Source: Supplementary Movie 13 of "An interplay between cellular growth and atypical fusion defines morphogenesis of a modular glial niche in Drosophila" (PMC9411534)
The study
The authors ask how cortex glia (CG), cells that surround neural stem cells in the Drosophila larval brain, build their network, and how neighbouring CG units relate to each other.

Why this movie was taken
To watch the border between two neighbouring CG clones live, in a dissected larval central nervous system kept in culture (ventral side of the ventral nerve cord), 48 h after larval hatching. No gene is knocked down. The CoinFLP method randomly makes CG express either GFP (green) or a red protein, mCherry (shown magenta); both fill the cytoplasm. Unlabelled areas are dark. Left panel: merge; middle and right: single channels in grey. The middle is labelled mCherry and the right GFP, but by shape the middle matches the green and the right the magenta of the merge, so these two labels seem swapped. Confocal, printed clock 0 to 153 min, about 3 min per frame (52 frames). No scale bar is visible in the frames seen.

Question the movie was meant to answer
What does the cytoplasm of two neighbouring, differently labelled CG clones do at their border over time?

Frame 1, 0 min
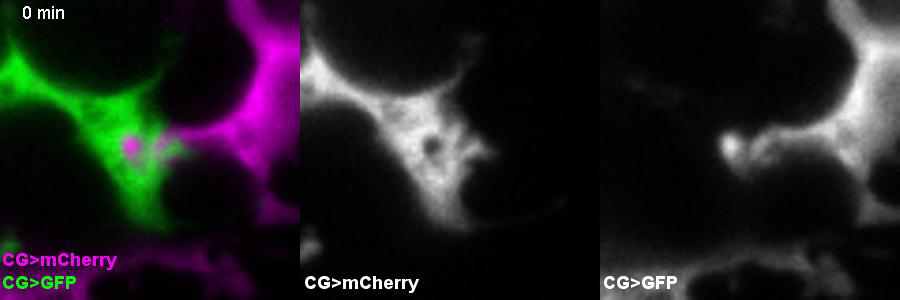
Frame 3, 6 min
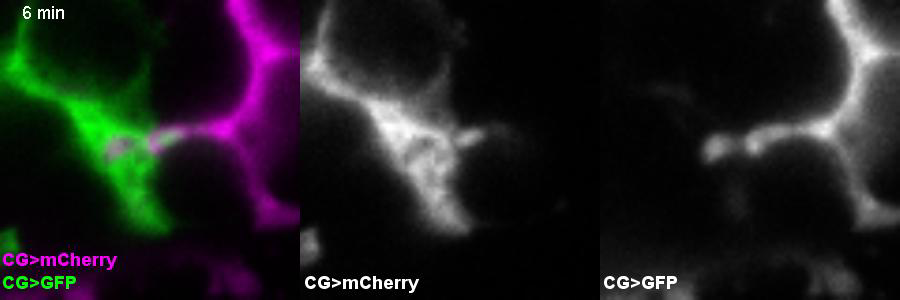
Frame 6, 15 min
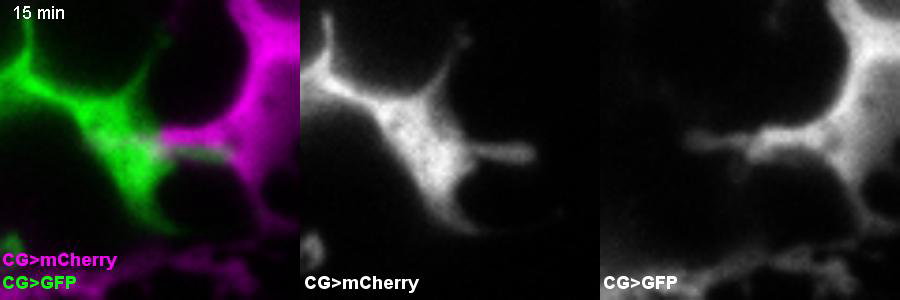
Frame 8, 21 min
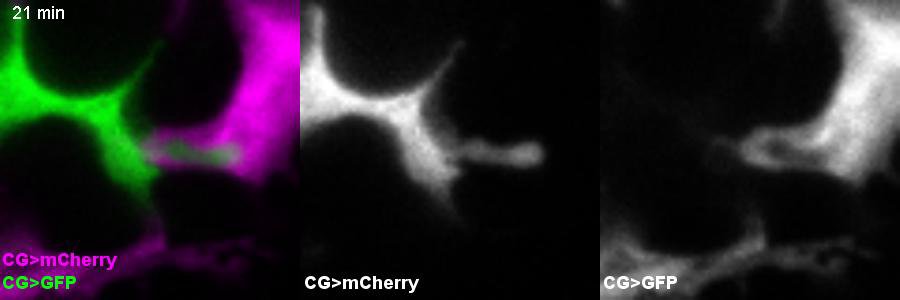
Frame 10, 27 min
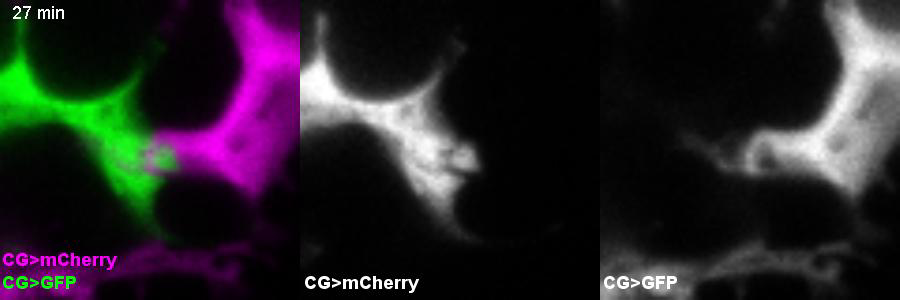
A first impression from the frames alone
The two clone bodies widen and narrow in opposite phase, roughly every 20-25 min. Seen by eye: the mCherry body is broad and full near 21-24, 39-42, 66, 87-90, 108-111, 135 and 153 min. It is reduced to a rim around its chamber near 12, 30-33, 54, 75-78, 96-102, 123-126 and 144-147 min. The GFP body tends to do the reverse, and the link from the lower meshwork changes in step. The notes call this focus drift, but drift need not return so regularly. Because distant structures change together, the likeliest cause is a cyclic axial shift of the sample, such as temperature or refocus cycling. A slow rhythmic movement of the cultured nerve cord, or fluid moving between glial compartments, is a more speculative alternative. Either way, the cycle could impose false rhythms on apparent protrusion and withdrawal.

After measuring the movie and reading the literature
A 23-minute focus cycle mimics pulsing glia
Two neighbouring glial units seem to swell and shrink in turn every 23 minutes, but many parts of the image, and a second movie, shift together on the same clock, so the likeliest cause is the tissue moving slowly up and down through the imaging plane rather than pulsing cells.

No direct axial test could be run: there are no beads, z-stacks or stage and temperature logs. What follows shows a shared rhythm and infers its cause.

Cortex glia wrap neural stem cells, and the movie asks what two neighbouring glial units do where they meet. The first reader saw both bodies widen and narrow in opposite phase every 20-25 min and suspected a moving focal plane.

The rhythm is real. Areas of both colours cycle at 7.5 frames, about 22.6 min, with r = -0.86 between them. One mCherry threshold falls short of significance (p 0.08). The main component of image change, 44% of the variance, fits one sinusoid with R2 0.91.

It is not a clone property. In Movie 13, 22 of 58 tiles follow the cycle; 13 have one phase, 9 the opposite and none lie between. Each colour contains both groups, though in opposite proportions, which produces the apparent alternation. A synthetic travelling wave would have been seen; the data show a standing pattern. Averages of the extreme frames look like two optical sections, a full body and a rim.

Movie 12, a different border, repeats the cycle in 53 of 72 tiles, all in two opposed groups. It keeps exactly one frame of offset from Movie 13 (r 0.98) through all three thirds and shares small irregularities. One extra check, background brightness, did not clearly support a common recording. Movie 14 lacks the cycle in 115 of 115 tiles, although the test recovers it from Movie 13 at Movie 14's timing. The rhythm belongs to one or two recordings, not to cortex glia.

I infer a cyclic shift between tissue and displayed plane (about 93%), most likely instrumental (85%). The Methods describe a heated chamber on a piezo stage, but temperature as the driver is untested. Movement of the whole nerve cord remains possible (8%). Cyclic axial stage jumps are documented in other live imaging (PMC10022679).

Consequences are limited. Movie 13's GFP protrusions do not follow the cycle, so the authors' probing there is not explained away. Movie 12's GFP protrusion area does follow it (R2 0.39, r = -0.67), so some apparent withdrawals are probably sectioning. Figure 7 shows both phases without comment and swaps the two movies' numbers; its ages, 34 and 48 h, are hard to reconcile with a single recording. That last point is inference and needs the original files.

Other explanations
1. Biological axial movement of the whole nerve cord, about 8%. FOR: moves everything together and would be shared by two fields of one sample, so the Movie 12 match does not exclude it. AGAINST: steady clock (phase SD 2-6 degrees); 0 of 115 tiles in Movie 14; no 23 min tissue rhythm found in my searches. Untested directly.
2. Fluid exchange between the two clones, about 2%. FOR: r = -0.86 between colours in Movie 13. AGAINST: within each colour both phases occur (GFP 3/6, mCherry 10/3); in Movie 12 the above-100 areas of the two colours rise together (4 and 3 degrees), although the GFP >40 area does not cycle there; structures away from the border are included.
3. Separate pulsation of each glial unit, about 1%. AGAINST: two different borders keep one-frame registry through all three thirds of the movie.
4. Travelling contraction or signal wave, <1%: quadrature share 0.018-0.026 against 0.203 in the control.
5. Noise, splicing, saturation, display scaling, <1%: AR1 nulls (6); no repeated frames, saturation at most 2.2% (1); scaling cannot drive one channel's tiles in opposite directions.

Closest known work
Nearest: PMC10022679 (Fast4DReg; opened, passages). Same: live 3D imaging with cyclic axial displacement (a banded kymograph from a stage that jumped cyclically), and temperature-driven drift named as a common cause. Differs: other sample and microscope, abrupt jumps, no 23 min period. PMC8826139 (Incubascope; opened, passages): checks axial stability; no cycle. PMC9411534 (source; opened): border dynamics, no rhythm. PMC5317010 and PMC13387613 (titles and openings only): wing-disc calcium waves and a daily cortex-glia peroxisome rhythm; neither matches. What is left as new is only a caution about these two movies, not a biological finding.

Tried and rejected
Travelling wave: rejected with a positive control (33). Fluid exchange: disfavoured by tile counts per colour (33) and by Movie 12 (6). Lateral stage swing: in-plane shifts do not cycle consistently (R2 0.06-0.62 over channels and axes); the large mCherry x value is probably shape change (16). Chance match of two sessions: disfavoured by shared residuals and stable lag (21, 33). Do border protrusions merely follow focus? Mixed (21): Movie 13 GFP protrusion area R2 0.00 (no); Movie 13 mCherry 0.19, p 0.04, r 0.44 with PC1 (weak); Movie 12 GFP 0.39, p <0.001, r -0.67 (yes); Movie 12 mCherry 0.18, p 0.04, r -0.39 (weak, mostly zero values). Not corrected for four tests; only Movie 12 GFP survives correction.

